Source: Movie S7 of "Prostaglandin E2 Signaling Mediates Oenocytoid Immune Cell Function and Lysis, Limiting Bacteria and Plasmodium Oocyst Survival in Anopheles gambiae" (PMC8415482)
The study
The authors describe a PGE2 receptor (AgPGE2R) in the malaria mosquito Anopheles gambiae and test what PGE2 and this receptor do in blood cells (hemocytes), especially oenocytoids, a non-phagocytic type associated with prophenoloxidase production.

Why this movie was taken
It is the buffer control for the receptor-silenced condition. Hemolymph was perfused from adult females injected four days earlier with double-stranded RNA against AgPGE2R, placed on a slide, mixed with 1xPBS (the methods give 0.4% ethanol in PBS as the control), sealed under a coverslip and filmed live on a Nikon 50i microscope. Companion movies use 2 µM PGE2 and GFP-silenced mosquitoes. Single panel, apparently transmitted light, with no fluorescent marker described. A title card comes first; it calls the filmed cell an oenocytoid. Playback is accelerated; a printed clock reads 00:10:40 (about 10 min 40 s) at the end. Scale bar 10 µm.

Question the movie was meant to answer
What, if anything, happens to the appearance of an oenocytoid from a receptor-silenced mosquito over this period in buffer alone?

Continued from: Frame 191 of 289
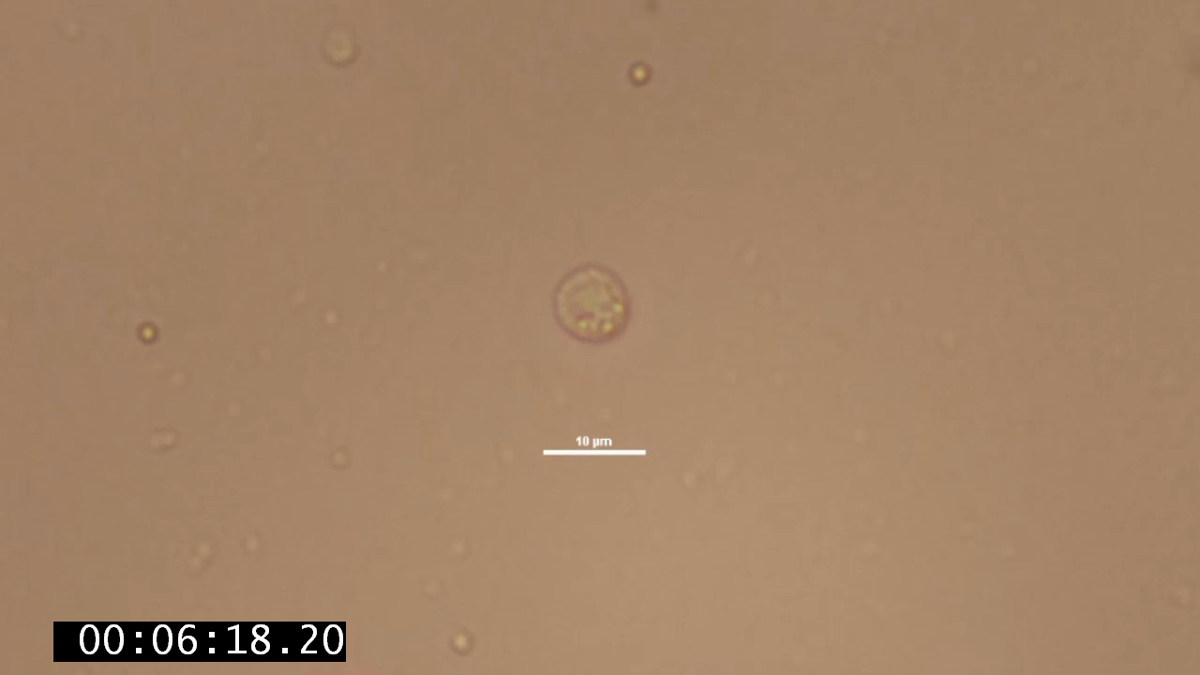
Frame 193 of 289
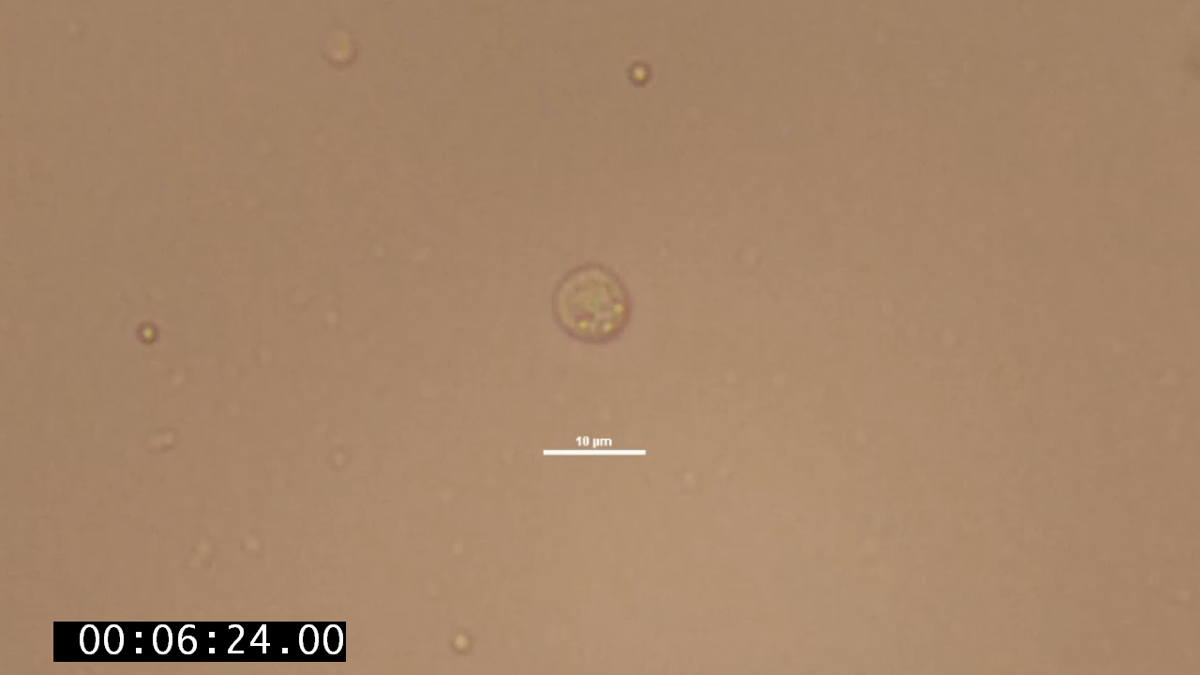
The oenocytoid did not visibly change over these six seconds. It stays round, in place and a little over 7 µm across, with a continuous rim and no bleb or discharged material, so its membrane still appears to be holding in buffer.

A few of the bright bodies look slightly fainter, but the main ones keep their positions inside the same edge of the cell. Particles far from the cell fade over the same seconds, so a small loss of focus or image quality explains this better than granules emptying. The bodies neither merge nor reach the rim, which fits retained granules or vacuoles, though their contents remain unknown.

I have been calling the surrounding particles free, but most hold their positions here and are probably resting on the glass. The cell's own stillness may likewise reflect settling or light adhesion, and says little about its physiology.

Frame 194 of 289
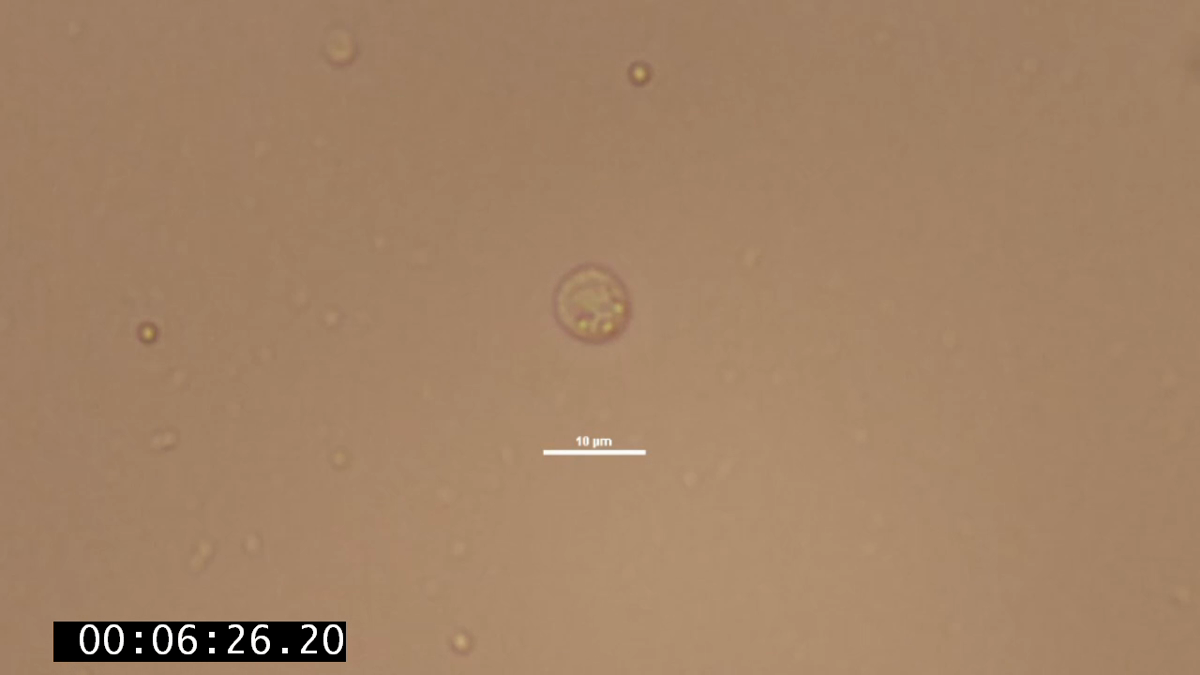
The oenocytoid did not visibly change over these two seconds or so. It stays round, in place and a little over 7 µm across, with a continuous rim and no bleb or discharged material, so its membrane still appears to be holding in buffer.

The bright bodies remain clustered inside the same edge of the cell, and those that had looked fainter are distinct again. Faint particles far from the cell also reappear, which supports the earlier reading that focus or image quality, rather than granules emptying, caused the dimming. The central area looks slightly better outlined, as it did around 5 min 40 s. Its return in the same part of the cell is compatible with a nucleus or large vacuole that comes in and out of clear view, but a difference this small, at a moment when the whole image sharpens, cannot settle that.

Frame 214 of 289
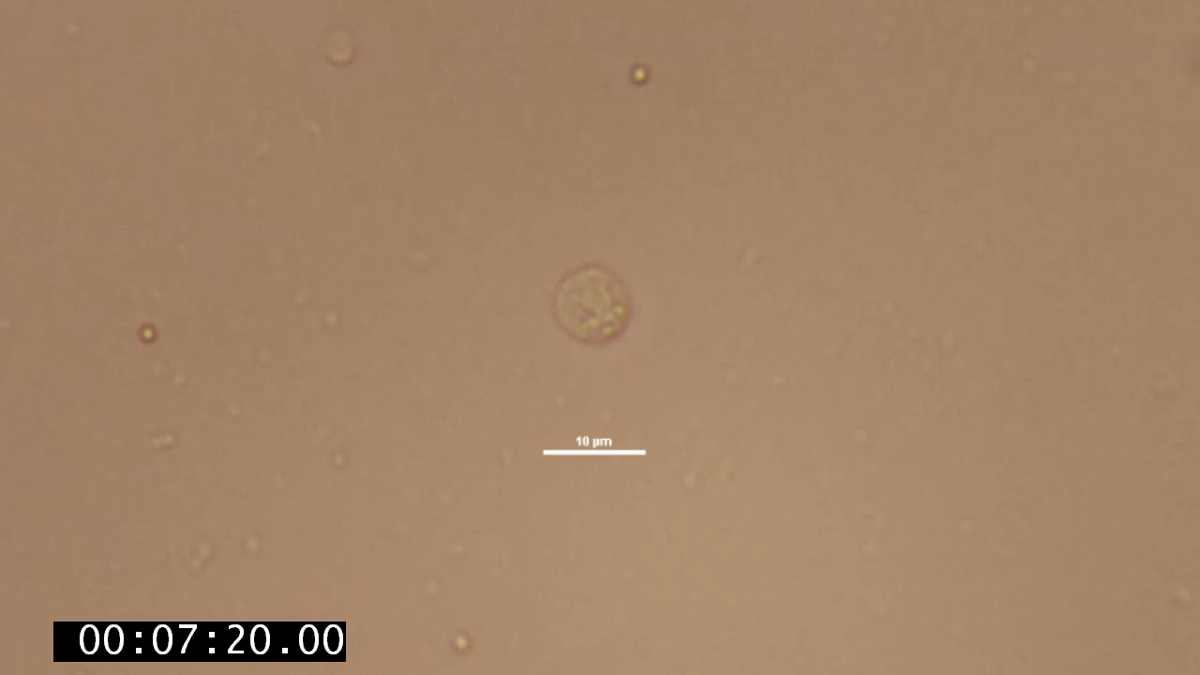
The oenocytoid is still intact at 7 min 20 s, so nearly another minute in buffer has brought no lysis or visible discharge from this receptor-silenced cell. It stays round and in place, with no bleb or break, but it widens again, from about 7.3 to 7.5 µm. The free particles look sharper at the end than at the start, so the increase is not blur. At a similar focus around 3 min the cell was about 6.9 µm across, so the enlargement is sustained, as continued water uptake or slow flattening on the glass would produce.

The rim becomes thinner and the interior finer-grained between 6 min 34 s and 6 min 45 s, then both largely hold. Particles far from the cell change at the same steps, so refocusing explains the abruptness. The rim is nevertheless fainter than at a similar focus around 3 min, which suggests that the cell now bends light less strongly because its cytoplasm is thinner or more dilute. The bright bodies look smaller and fainter, but the main ones remain in the same part of the cell, probably as retained granules or vacuoles; partial loss of their contents cannot be excluded without a label.

The central area has faded again with the refocusing, so whether it is a nucleus, a vacuole or an optical pattern remains open.

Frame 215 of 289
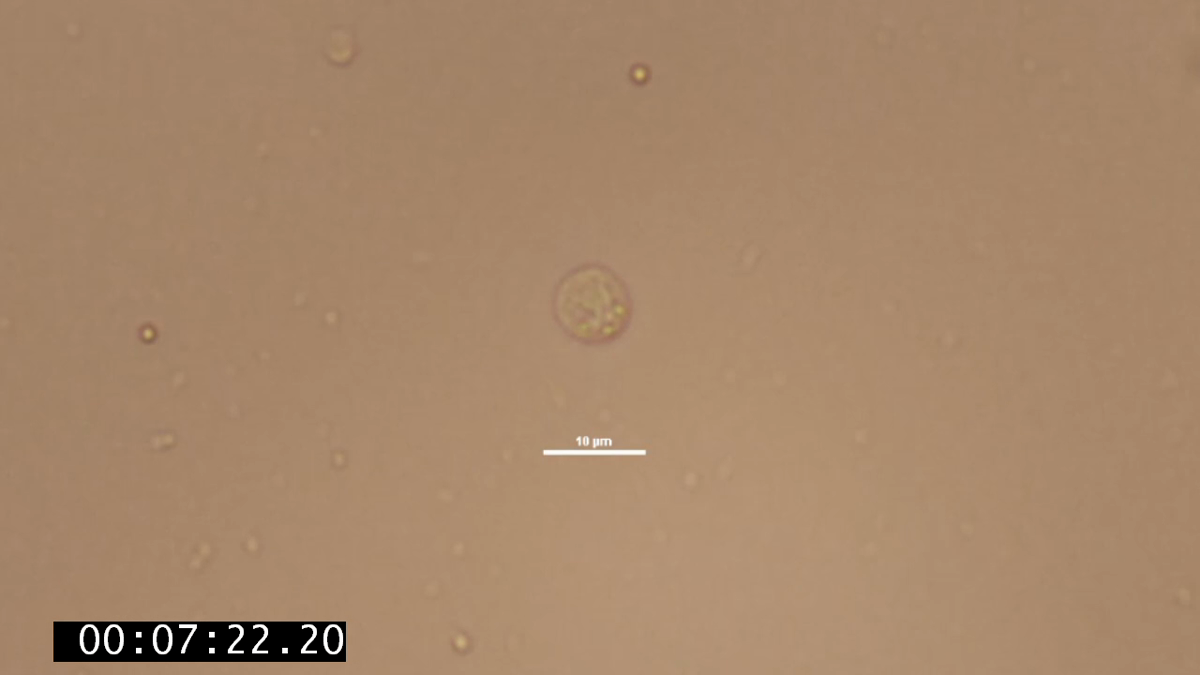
The oenocytoid did not visibly change over these two seconds or so. It stays round, in place and about 7.5 µm across, with a continuous rim and no bleb or material leaving it, so its membrane still appears to be holding in buffer at 7 min 22 s.

The bright bodies keep their places inside the same edge of the cell, but they stand out slightly less from the rest of the cytoplasm, which looks a little smoother. Faint particles far from the cell soften or change in clarity over the same step, so focus or image quality probably accounts for this rather than granules dissolving or emptying. The interval argues only against sudden rupture or bulk discharge at this moment; slow leakage of soluble proenzyme would still go unseen.

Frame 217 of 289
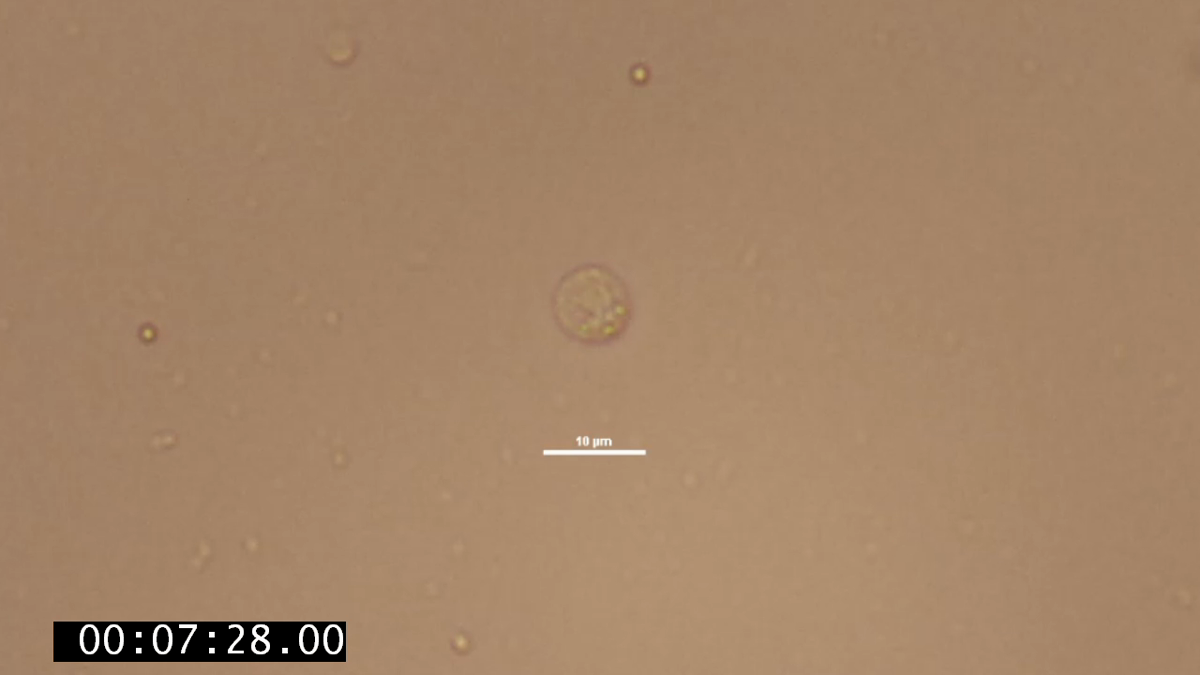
The oenocytoid did not visibly change over these six seconds. It stays round, in place and about 7.5 µm across, with a continuous rim and no bleb or material leaving it, so its membrane still appears to be holding in buffer at 7 min 28 s.

The bright bodies remain clustered inside the same edge of the cell, but their borders are softer and neighbouring ones seem to run together, while the central area looks slightly smoother. Faint particles far from the cell lose definition over the same seconds, so blur or image quality explains this better than granules fusing or emptying. The same bodies have already blurred and separated again earlier in the recording, and their steady position fits retained granules or vacuoles. The interval adds only that no sudden rupture or bulk discharge occurred here.

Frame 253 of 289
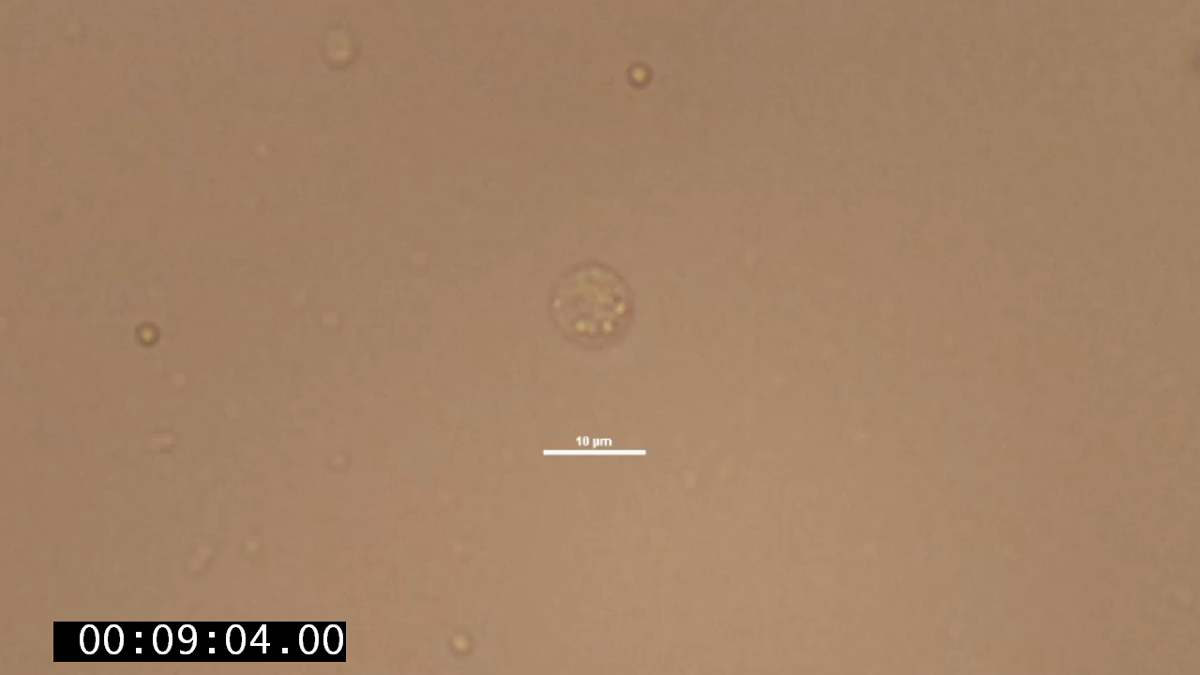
The oenocytoid is still intact at 9 min 4 s, without lysis, blebbing or visible discharge, but this is one of its fastest phases of enlargement. It remains round and in place while its outline widens from 7.5 µm to about 7.9 µm by roughly 8 min 30 s to 8 min 50 s, then levels off. Its rim loses over a third of its contrast over the same period. The free particles blur too, but at a similar blur around 5 min 20 s the cell measured only 7.0 to 7.1 µm and kept a rim about twice as strong. Focus therefore does not explain the change. Water entry that dilutes the cytoplasm would account for both the wider outline and the fainter rim, perhaps with some soluble protein leaking out; the cell could instead be flattening and thinning on the glass, which this view from above cannot rule out.

The bright bodies now stand out as several separate, rounded spots along the same side of the cell, with a smoother margin between them and the rim. They had seemed to run together at 7 min 28 s, so their separation again argues against fusion. They are probably retained granules or vacuoles, more conspicuous now that the cytoplasm around them has less contrast. None visibly leaves the cell.

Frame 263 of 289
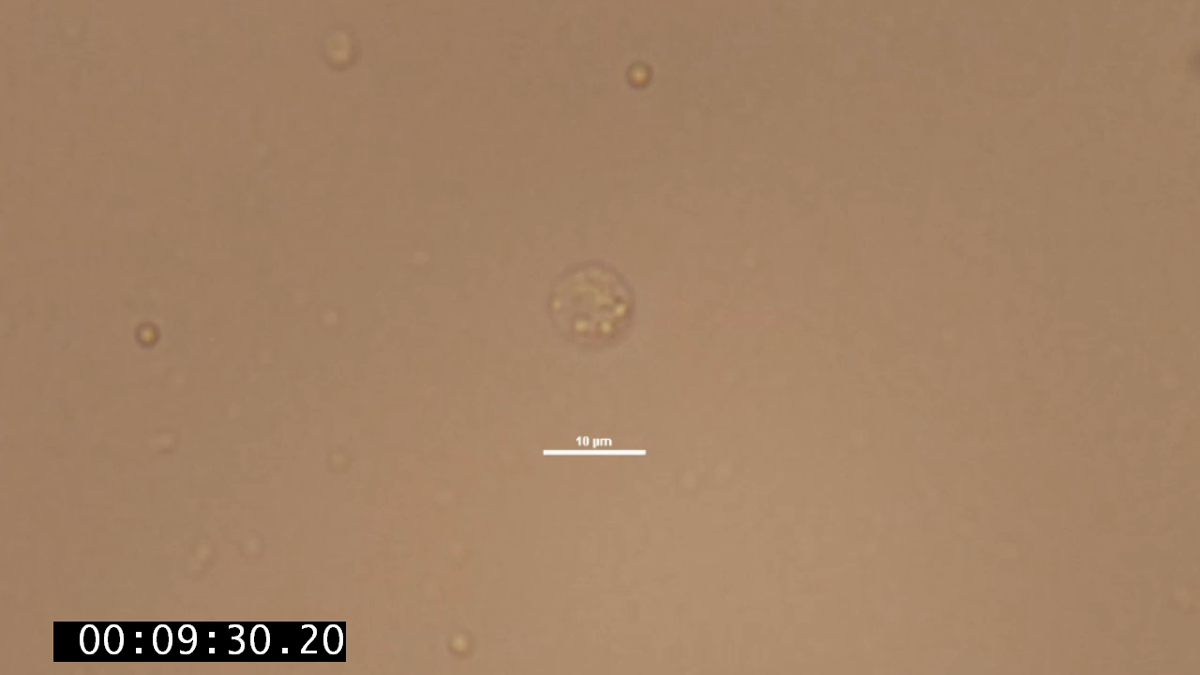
The oenocytoid did not visibly respond over these 26 seconds and is still intact at 9 min 30 s. It stays round, in place and about 8 µm across at both ends of the interval, with a continuous though faint rim and no bleb or discharged material. Its enlargement has therefore paused, and its rim is no longer losing contrast, as if water entry had come close to balance or the membrane had reached a limit; if it was instead flattening on the glass, that too has stopped.

The bright bodies keep their places along the same side of the cell. They sharpen briefly around 9 min 7 s to 9 min 9 s, with the free particles, and are clearly separate then; by the end their borders soften again and some neighbours look joined, while the central texture becomes coarser. This is focus rather than vacuole or granule fusion. Their fixed positions fit retained granules or vacuoles rather than bodies moving to the membrane for release. Slow leakage of soluble proenzyme would still be invisible.

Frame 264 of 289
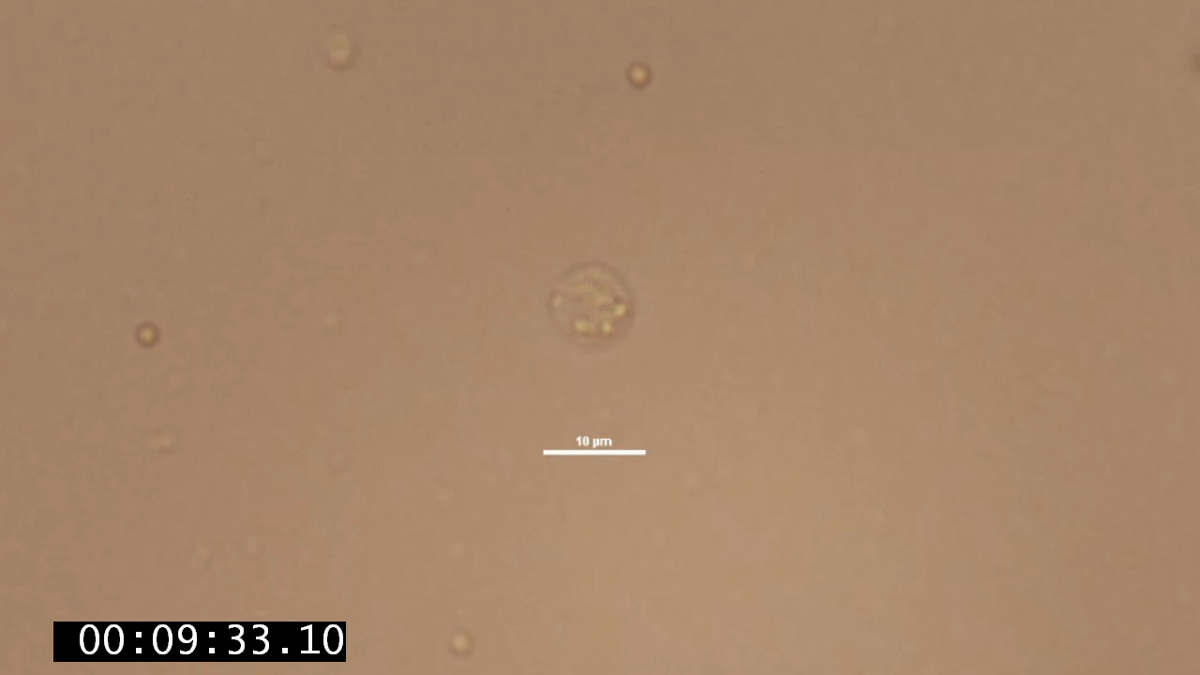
The oenocytoid did not visibly change over these two to three seconds. It stays round, in place and about 8 µm across, with a continuous, faint rim and no bleb or discharged material, so its membrane still appears to be holding in buffer at 9 min 33 s.

The main bright bodies keep their places along the same side of the cell. The smaller spots toward the opposite edge look fainter and the central texture smoother, but faint particles well away from the cell also fade or lose their outlines at the same step. Focus or image quality therefore explains the dimming better than granules emptying, and the fading particles are not evidence of material dissolving or being taken up. The interval argues only against sudden rupture or bulk discharge at this moment.

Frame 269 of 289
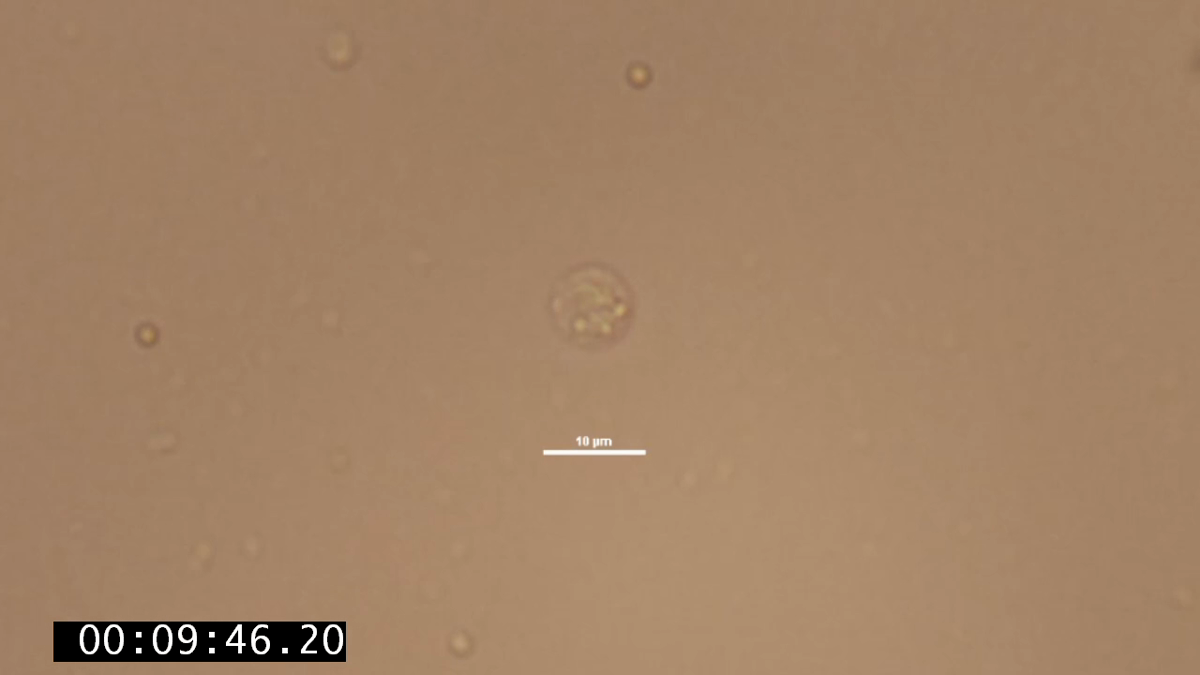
The oenocytoid did not visibly respond over these 13 seconds and is still intact at 9 min 46 s. It stays round, in place and about 8 µm across at both ends of the interval, with a continuous, faint rim and no bleb or discharged material. The cell is therefore no longer enlarging, although it remains wider and fainter-rimmed than earlier in buffer. Its membrane has not ruptured, but after that change its control of water and ions cannot be assumed to be normal.

The main bright bodies hold their places along the same side of the cell. The lowest ones look slightly rounder and the central texture a little more continuous, but these differences are no larger than the flicker between neighbouring frames, so they do not show granules fusing or emptying. The faint particles that had dimmed well away from the cell are visible again in the same places, which supports the earlier reading that image quality, not dissolution or uptake, made them fade.

